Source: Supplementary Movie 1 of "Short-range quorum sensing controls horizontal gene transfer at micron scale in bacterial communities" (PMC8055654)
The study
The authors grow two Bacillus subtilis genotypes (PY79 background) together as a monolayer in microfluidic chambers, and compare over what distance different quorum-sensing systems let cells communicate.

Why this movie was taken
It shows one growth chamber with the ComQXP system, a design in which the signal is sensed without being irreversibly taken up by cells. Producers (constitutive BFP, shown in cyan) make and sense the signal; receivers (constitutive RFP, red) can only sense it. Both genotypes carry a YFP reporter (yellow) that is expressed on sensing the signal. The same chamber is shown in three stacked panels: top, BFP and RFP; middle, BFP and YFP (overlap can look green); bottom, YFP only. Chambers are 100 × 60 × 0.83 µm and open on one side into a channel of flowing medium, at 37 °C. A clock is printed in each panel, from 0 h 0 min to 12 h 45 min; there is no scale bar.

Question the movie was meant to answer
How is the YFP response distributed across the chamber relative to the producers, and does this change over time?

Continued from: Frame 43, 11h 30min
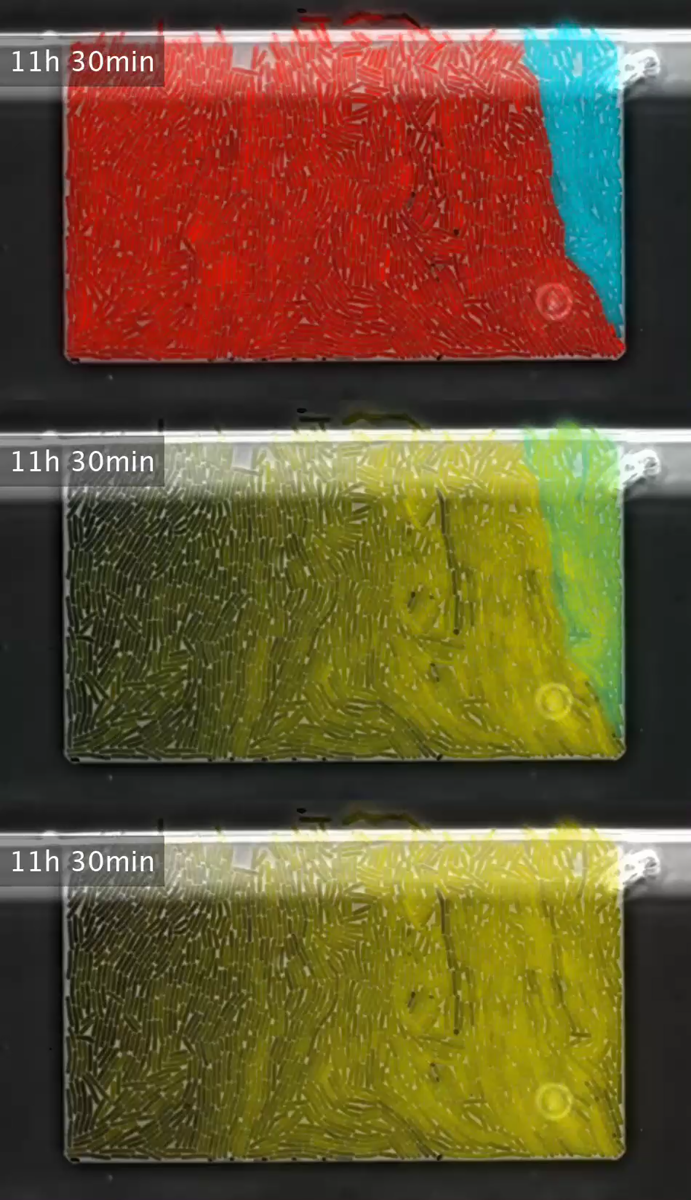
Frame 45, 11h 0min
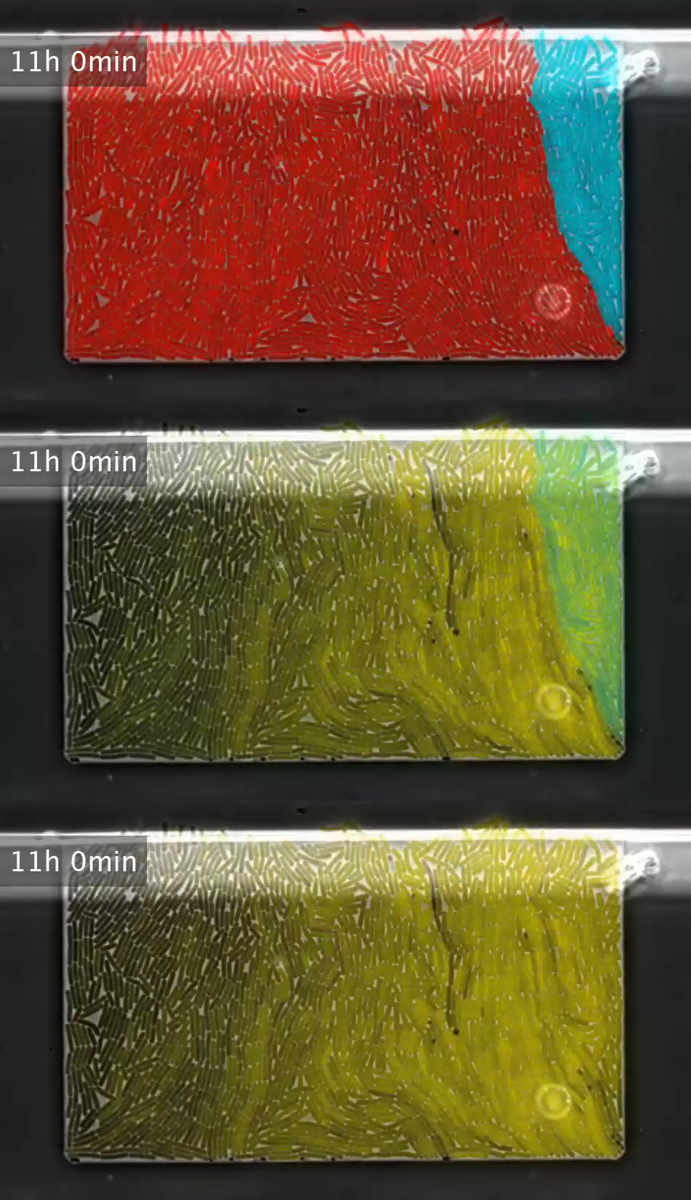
The community keeps its ComX response in place while outflow clears probable dead cells and the poor-responder file keeps growing. This is 11 h, half an hour on. The low-YFP file now runs about 30 µm from the stuck body to near the mouth, up from about 25 µm; cells dividing at and beyond the tethered end probably supply it faster than outflow trims it.

The dark rods behind that body, now little more than small dots, travel roughly 8 µm outward until level with it, while those ahead have left or dispersed. Receivers there realign, so the loose swirl was again transient. In the dim half, small triangular gaps open where differently aligned groups of rods meet, probably a packing effect rather than cell death; the earlier gap at the mouth closed within 15 minutes.

The low-YFP producer streak is now hard to find, but dim receivers still line parts of the border. That border shifts only 1–2 µm at the mouth, the producers' inner tip edges about 1 µm further toward the back wall, and YFP reach holds.

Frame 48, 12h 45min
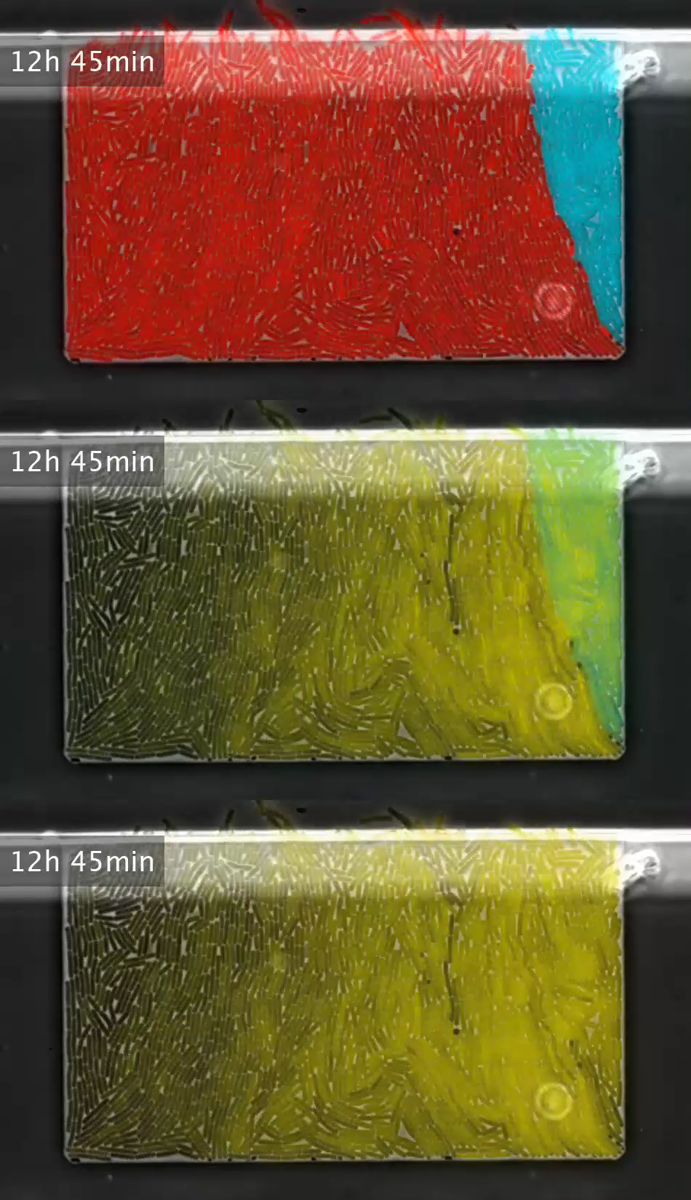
The community ends the movie with its ComX response still spanning tens of micrometres, while growth keeps replacing the cells that carry it. This is 11 h 45 min, 45 minutes on. YFP still fades from the producers through mid-chamber receivers to near-dark cells at the opposite wall, as expected if ComX supply roughly balances loss into the flow and receivers do not irreversibly take it up. Compared with the start, the half-bright level lies about 8 µm farther from the producers, a slow creep that could be ComX build-up or brighter lineages filling mid-chamber.

The low-YFP file stays tethered to the stuck body but loses roughly 5 µm of its outer end, which kinks as neighbouring rods crowd it; outflow here probably outpaces renewal. Two dark dots beside it drift about 11 µm outward, so brisk flow continues. Gaps among the dim receivers close, confirming transient packing faults, whereas crosswise receivers and a gap persist near the back wall, where flow is slowest. Dim chains now trail outside. The border shifts only about 1 µm, but the producers' inner tip now lies about 7 µm deeper than at the start, so they have slowly displaced receivers from the slow-flow corner without widening the patch.

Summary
A packed, one-cell-thick *Bacillus subtilis* sheet shares a diffusing signal while growth renews its cells. In ComQXP, known from other work, ComQ isoprenylates ComX; ComX binds ComP, and ComP phosphorylates ComA (PMC4008528), which presumably drives the YFP reporter in producers and receivers. Printed hours run one ahead at 30 and 45 minutes, so the movie ends at about 11 h 45 min (printed 12h 45min).

YFP is already on at 0 h, from producers into mid-chamber receivers, and this pattern lasts throughout. Growth pushes cells outward and should dilute YFP over hours (late in the movie, dots and files drift as if cells double roughly every 65–90 minutes), so continuing expression must sustain it. The producers' width at the mouth varies between roughly 15 and 23 µm. Their inner tip creeps about 7 µm along the side wall toward the back, mostly after 9 h, without enlarging the patch. Lineages add texture: a step in YFP is present at about 2 h 45 min (printed 3h 45min), and a group of poor responders persists from about 5 h. ComX supply probably roughly balances loss into the flow.

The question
The community responds in a broad gradient rather than only among producers. YFP is equally strong in producers and adjacent receivers, falls to half about 48 µm from the border at the start and about 56 µm at the end, and is faint at the opposite wall. This slow outward creep of about 8 µm comes mostly after 6 h 30 min and is not matched by a larger source; compare printed 0h 0min, 3h 45min, 7h 30min, 9h 15min and 12h 45min.

The movie answers clearly for this chamber that the response is long-range and broadly stable. It answers only partly why: ComX itself is unseen, onset precedes the movie, brightness is read from display images, brighter lineages could cause the creep, and stable YFP would hide brief changes. In the paper's movie of the absorbing PlcR-PapR system, receiver YFP instead drops sharply at the border and is nearly gone within about 30 µm, although that reporter and patch geometry differ.

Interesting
A low-YFP receiver lineage stays beside a stuck dark body from about 5 h to the end, although its RFP persists and its neighbours are bright. A dim rod held against the body pivots to become the inner end of a tethered file, which then grows from about 11 to 31 µm between 8 h 45 min and 11 h. Inner founders, sheltered by the obstacle, may feed an inherited poor-response state or mutation. I am confident of its persistence, but not of its cause. Lineage tracking, recovery and sequencing, and chambers with artificial posts would test this.

A single RFP-rich, low-YFP filament about 15 µm long in the dim half (printed 9h 15min) hardly lengthens for an hour, then loses its RFP within 15 minutes by about 10 h 15 min, leaving a dark streak. It probably stopped dividing, accumulated RFP and died. I am moderately sure; membrane and viability dyes with faster imaging would test it.

The producer border repeatedly shifts at the mouth and recovers, while its inner end persists and slowly takes the slow-flow corner. A few deep cells may therefore maintain the signal source. I am fairly confident that they anchor it; photoablating deep versus outer producers, then tracking YFP, would test whether they control signalling.

